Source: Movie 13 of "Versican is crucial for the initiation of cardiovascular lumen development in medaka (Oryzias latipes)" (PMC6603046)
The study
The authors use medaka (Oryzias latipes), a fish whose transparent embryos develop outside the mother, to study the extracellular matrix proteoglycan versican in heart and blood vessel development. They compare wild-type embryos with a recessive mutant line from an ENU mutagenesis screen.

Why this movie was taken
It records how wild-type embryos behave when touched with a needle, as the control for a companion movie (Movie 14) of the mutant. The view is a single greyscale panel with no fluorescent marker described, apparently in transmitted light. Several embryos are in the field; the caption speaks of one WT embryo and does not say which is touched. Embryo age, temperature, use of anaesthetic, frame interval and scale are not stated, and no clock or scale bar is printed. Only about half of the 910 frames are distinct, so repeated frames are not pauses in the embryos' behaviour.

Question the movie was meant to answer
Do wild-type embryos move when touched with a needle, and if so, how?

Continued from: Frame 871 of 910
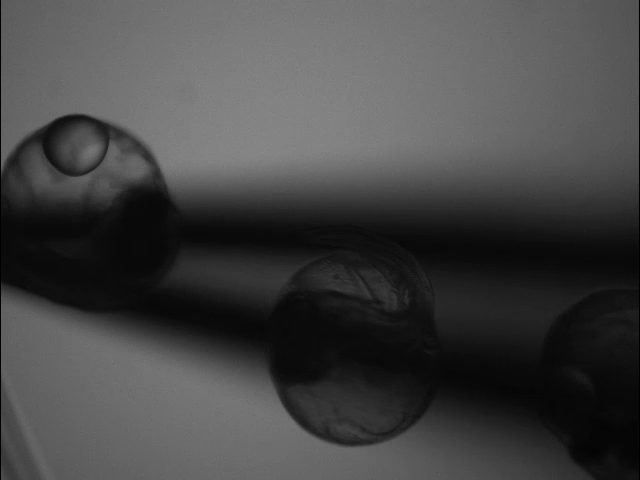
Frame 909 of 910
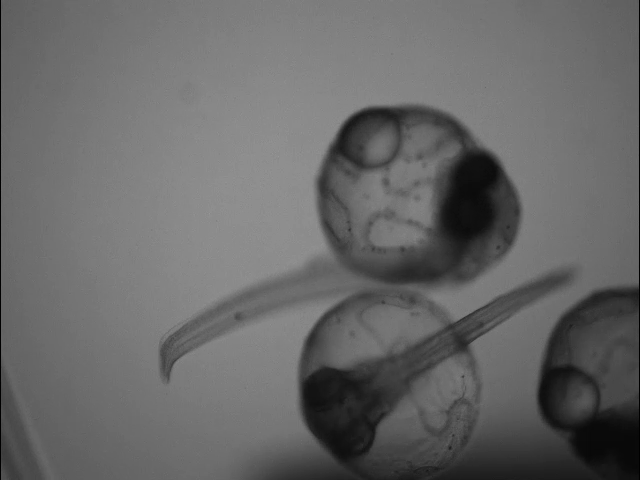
The upper embryo ends the movie with another probable touch response: its tail draws in and then extends again. While the focused instrument pushes it along by its head and yolk, the tail trails out long and blurred. Within a few frames the body rolls to show both eyes and the tail is drawn in short, its end turned. As the tool lifts away the tail lengthens again while the head rolls partly back. Foreshortening during these rolls must contribute, but the speed of the withdrawal and the curled tail end also fit axial contraction followed by relaxation. Its end stays hooked with nothing visibly touching it after the head has come to rest, so some muscle tone may remain there.

The central embryo's hook opens early and the tail straightens, although the blurred tool lies over it. It then stays straight as its neighbour is pushed against it, so its muscle has probably relaxed.

Overall, these wild-type embryos can contract and recover repeatedly, in short bouts of coils that can alternate between flanks. Bends followed contacts that included the head or the flank beside the trunk more clearly than presses on yolk alone; some central bends may be spontaneous, and sustained swimming was not evident.

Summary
These wild-type medaka embryos have axial muscle on both flanks, which in fish generally is driven by skin touch neurons through hindbrain and spinal circuits. At the start (frame 1) the central embryo rested with a straight tail. Early handling mostly rolled it passively (91–103). After contact beside the trunk it swung its tail, folded it beside the head, opened and refolded it (143–173), then relaxed. It bent and recovered again after the next such contact (301–317), and stayed relaxed as the blurred instrument passed, probably above the skin (333–383).

The upper embryo, once contacted, swept its tail in, hooked its end, turned and straightened (423–447), and after a later shove folded twice and straightened (495–509). Presses on its yolk alone moved it without a clear bend (539–557 and 581–601), whereas contact over the eye and nearby yolk was followed by a fold and recovery (627–647). The central embryo folded three times with swings toward the opposite flank in between (511–559), folded untouched (665) and again as the tool reached its head (723), and later switched flanks (845–849). At the end (909) its tail was straight, while the upper embryo's tail had re-extended with a hooked end.

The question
Yes, at least two wild-type embryos move around the time of needle contact. They coil the trunk and tail, open them, and often coil again, sometimes toward the opposite flank, before straightening. The best evidence is the repeated folding soon after contact (143–173 and 495–509), the single fold at 627–647, and the refold as the tool reached the head (721–727), since several folds continued or recurred with the tool clear. The alternating coils at 511–559 show short rhythmic bouts. No sustained swimming was evident.

The link to touch is less certain. The instrument also pushes and rolls the embryos, some contacts evoke no bend (539–601), and some bends occur without visible contact (665). Strength, delay in real time and response rate cannot be measured, and any difference from the mutant needs Movie 14.

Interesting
First, bends followed contacts that included the head or the flank beside the trunk (139–143, 283–301, 415–425, 485–493, 621–629, 723), while presses on yolk alone gave displacement without a clear bend (219–243, 539–557, 581–601). The yolk covering may drive touch circuits weakly. Confidence is low to moderate, because the tool often overlapped yolk and body together and force is unknown. Calibrated touches to head, yolk and tail in random order, with sensory neurons labelled, would test this.

Second, the central embryo coiled in bouts that outlasted any visible contact (511–559) and once with the tool out of view (665). In zebrafish embryos one touch can evoke up to three alternating coils, and spontaneous coils strongly resemble evoked ones (PMC4179717). The bends are muscular, but whether they are after-responses or spontaneous spinal activity is uncertain. Timed recordings of untouched embryos, then of the same embryos after one touch, would separate these.

Third, the upper embryo's tail end hooked sharply at both 431 and 909. Local contraction of the hindmost segments is possible, but drag, or contact with the dish at the end, could also bend it. Confidence is low. High-speed imaging from two angles, with muscle calcium imaging and a paralysed control, would decide.

